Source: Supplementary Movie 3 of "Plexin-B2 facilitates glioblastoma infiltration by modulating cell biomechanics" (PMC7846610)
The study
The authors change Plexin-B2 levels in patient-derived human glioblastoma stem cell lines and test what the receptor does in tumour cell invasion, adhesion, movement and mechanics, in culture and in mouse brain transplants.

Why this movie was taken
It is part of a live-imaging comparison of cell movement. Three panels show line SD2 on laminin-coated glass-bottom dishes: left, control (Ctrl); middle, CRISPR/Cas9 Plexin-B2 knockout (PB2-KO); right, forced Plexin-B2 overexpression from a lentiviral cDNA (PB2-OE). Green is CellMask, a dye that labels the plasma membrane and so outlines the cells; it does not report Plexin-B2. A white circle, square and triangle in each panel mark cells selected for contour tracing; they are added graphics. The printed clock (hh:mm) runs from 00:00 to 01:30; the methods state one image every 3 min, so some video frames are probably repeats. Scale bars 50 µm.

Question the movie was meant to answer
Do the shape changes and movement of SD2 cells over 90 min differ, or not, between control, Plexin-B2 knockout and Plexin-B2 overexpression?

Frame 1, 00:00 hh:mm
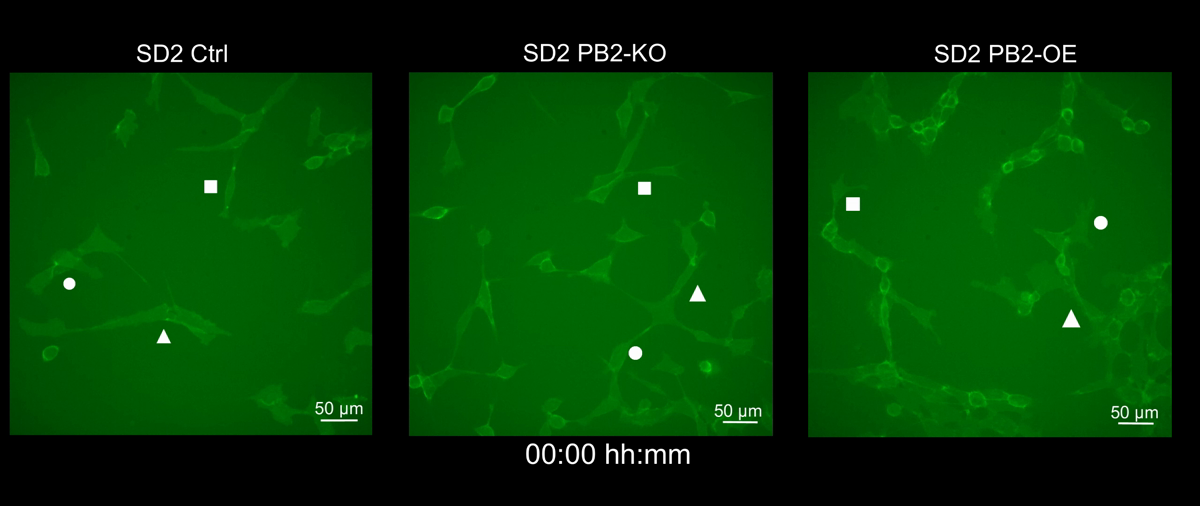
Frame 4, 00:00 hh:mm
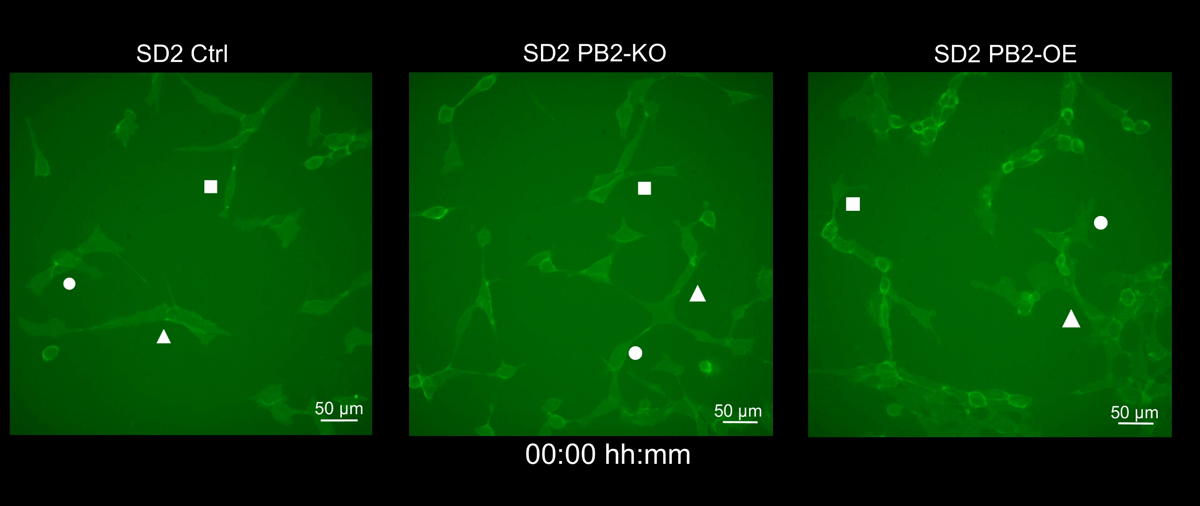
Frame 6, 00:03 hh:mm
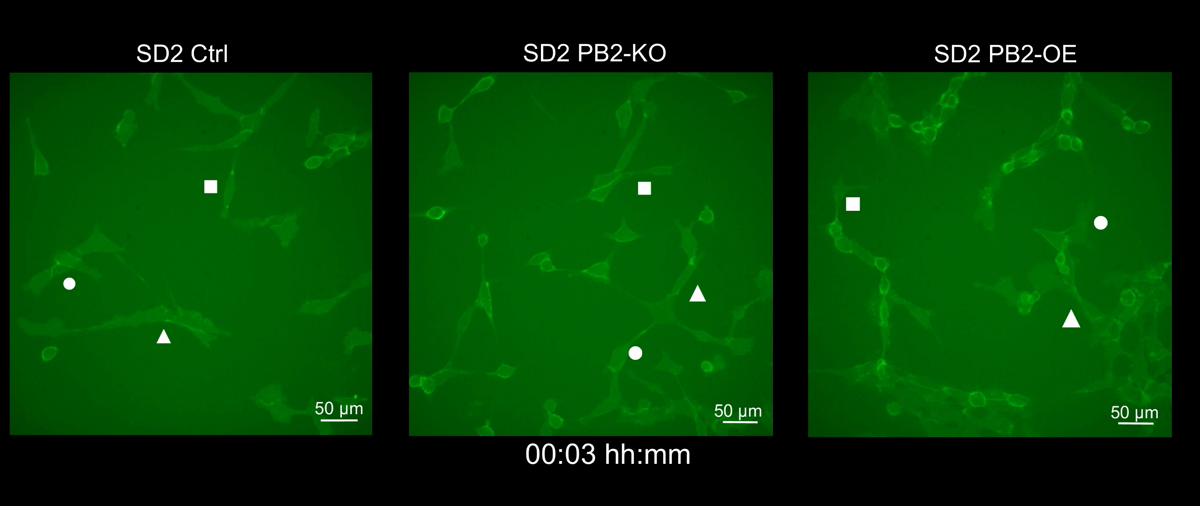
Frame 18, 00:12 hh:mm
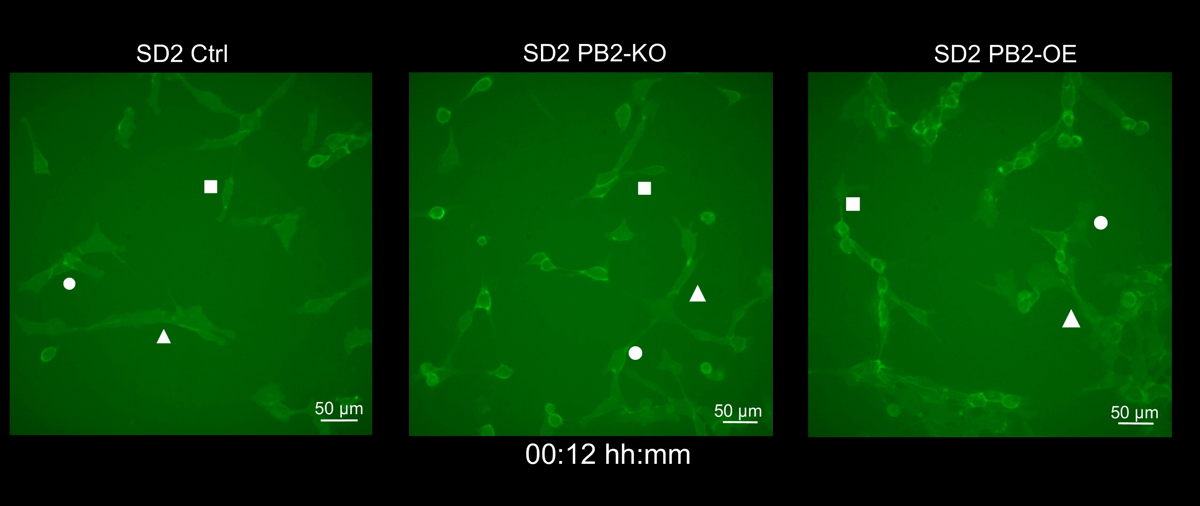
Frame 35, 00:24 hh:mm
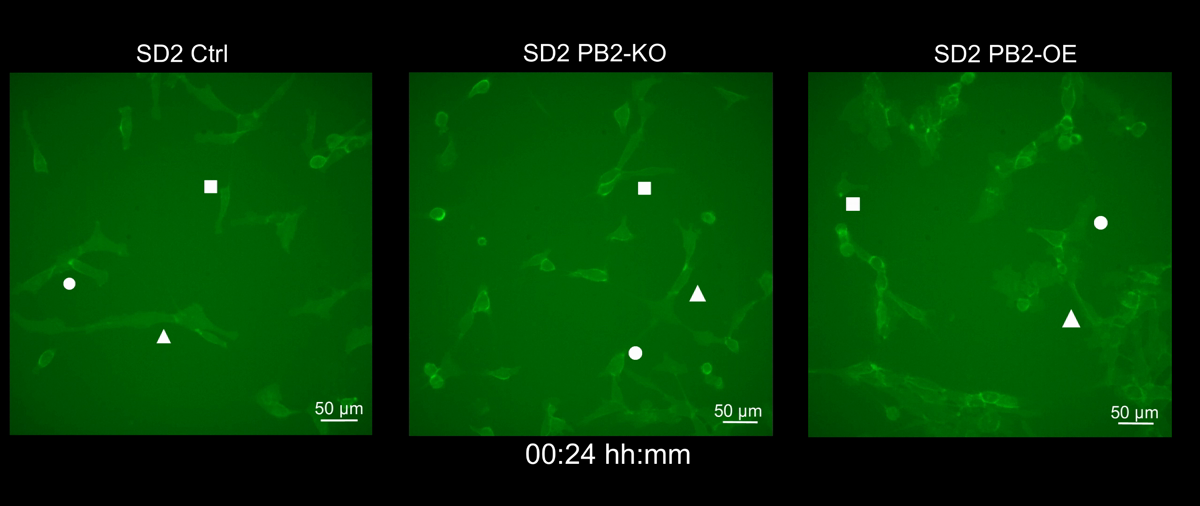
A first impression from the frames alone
Knockout and overexpression drift in opposite directions early on while control area stays flat. Frames, using the earlier area estimates: knockout cells round up and lose links in the first 12 to 18 min (area down about 15%), overexpressing clusters flatten and spread over about 50 min (area up about 13 to 19%), and control area hardly changes although its outlines keep changing. The knockout change is concentrated near the start, as expected if mounting, dye, light or temperature disturbed the cells. Inference: the same disturbance may push cells toward contraction or spreading depending on Plexin-B2 dose, so the movie could partly show recovery from a perturbation and not steady-state motility. The fields may also have been imaged separately and handled differently.

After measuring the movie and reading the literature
Two tumour-cell fields drift oppositely; cause untested
In one movie, a field of tumour cells lacking Plexin-B2 shrank during the first quarter hour and a field with extra Plexin-B2 flattened over the next 35 minutes, but with one field per condition, and a second cell line that did not repeat the pattern, the movie cannot say whether the receptor, the handling or the chosen field is the cause.

The cause cannot be tested here. There are no frames before staining, no unstained fields and one field per genotype, and the full pattern failed in the one comparable movie.

What is seen: cells on laminin constantly trade protrusion for retraction; when the two balance, covered area stays level. In the SD2 control field it does, changing by no more than about 3% in any 15 min up to 81 min. The other two SD2 fields are out of balance. In the knockout field, links between cells withdraw and some cells round up; area falls 14% in 15 min, with 19 of 31 cell-sized territories losing more than 10% and one gaining. In the overexpression field, chains of rounded cells flatten into sheets; area rises 20% between 15 and 51 min, with 21 of 27 territories gaining and two losing. The first reader's title is wrong on one point: the overexpression change is not early. It begins as the knockout change ends, so these are not one synchronous response with opposite signs.

The changes are visible by eye and exceed control's own range. Limits remain: the overexpression gain vanishes at high thresholds, where control also loses area, its dye signal holds up better than control's, and there is no z-stack.

In SD3 the early knockout loss and the overexpression spreading are both absent. Knockout cells there do lose area later, so the end-point sign agrees in two of two lines, but the SD3 interval includes zero. Movies 1 and 2 cannot test area.

My leading guess, at 35%, is settling after a 10-min dye incubation and mounting, with no settling time mentioned. Both SD2 drifts level off, and the paper finds no apparent morphology difference between SD2 knockout and control on laminin. Against it, a change decaying from time zero occurs in only one of six fields, and early outline activity is clearly raised in three of six, not including SD2 overexpression. Field-to-field differences (25%), a genotype effect without disturbance (15%) and the proposed dose-dependent response (10%) all remain open.

The nearest paper I opened, PMC8517024, links Plexin-B2 level to cell shape in stem cells; light alone can also reduce spread area. What I read of the source paper traces three cells per condition and nuclear travel, never area over time. The useful point is a caution: 'more static' rests on selected cells and on nuclei, while one overexpression field was spreading. Replicate settled fields, stained and unstained, in one plate would decide it.

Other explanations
(1) Fields differ in density and starting shape, with neither a disturbance nor a genotype effect: about 25%. For: one field per genotype; OE about 25% covered, KO and control 13-14%; SD3 differs. Against: control's own fluctuation is only -3 to +3% per 15 min, and KO and OE changes are widespread (19 of 31; 21 of 27 territories).
(2) Genotype effect without a disturbance: about 15%. For: KO ends lower in 2 of 2 lines; other work links the receptor to contractility and cell area. Against: SD3 KO interval includes zero; timing differs; OE has opposite signs in the two lines; SD2 changes stop within the movie.
(3) Plexin-B2-dose-dependent response to handling (first reader): about 10%. For: opposite signs in SD2; OE raises pMLC2 significantly in SD2 only (Fig. 5d). Against: different clocks (0-15 v 18-55 min); 0 of 1 repeat; lower myosin activity in KO does not simply predict contraction.
(4) Light damage: about 7%. For: light reduces spread area in fibroblasts; SD3 KO and OE lose area late. Against: SD2 KO loss is fastest at the start and then stops; SD2 OE spreads.
(5) Focus or display: about 3%. For: edge gradient falls in all six panels; no z-stack. Against: opposite signs and changes visible by eye.
Other or mixed: about 5%. Simultaneous imaging: background steps correlate weakly (0.29, -0.01, -0.12), inconclusive.

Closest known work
Nearest: PMC8517024 (passages opened), same group, human stem cells: OE cells angular with larger area, KO rounder with comparable size; CellMask for 5-10 min, imaged at once. Same: receptor level alters shape; same dye practice. Left as new: only the time course of opposite area drift in one SD2 field per genotype, which SD3 did not repeat.
PMC5117210 (passages opened): Plexin-B2 with Rnd3 rounds HeLa cells and cuts spread area; Plexin-B2 alone gives no phenotype. Differs: fixed cells, needs Rnd3.
PMC4686977 (passages opened): fluorescence light relaxes fibroblast force within seconds; reduced spread area is seen by 30 min and does not recover. Differs: no plexin, slower shape change.
PMC8718804 (abstract opening only): blue light affects PC3 motility. PMC4466685 (abstract opening only): Sema4C-Plexin-B2 induces actin dynamics and invasive migration.
Searches found no report of this drift; the search covers titles and abstracts only.

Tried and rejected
First registration gave 0 shift because fixed markers, shading and camera specks dominate; replaced by masked registration with a known-shift control, which also follows moving cells, so its totals are upper guides to stage drift (SD3 up to 4.8 px). High thresholds confuse dimming with area loss. Nuclear size and spacing in Movies 1-2: display brightens and saturates; rejected as a test. Background flicker as proof of simultaneous imaging: inconclusive. Outline change per perimeter: SD2 control 0.70, KO 0.58, OE 0.75; SD3 0.74, 0.78, 0.73: KO below control in 1 of 2 lines and OE below control in neither clearly, so it does not give a consistent 'static' ranking. My earlier statement that the sign does not follow genotype was too broad: KO end-point loss has the same sign in both lines, though not its timing.

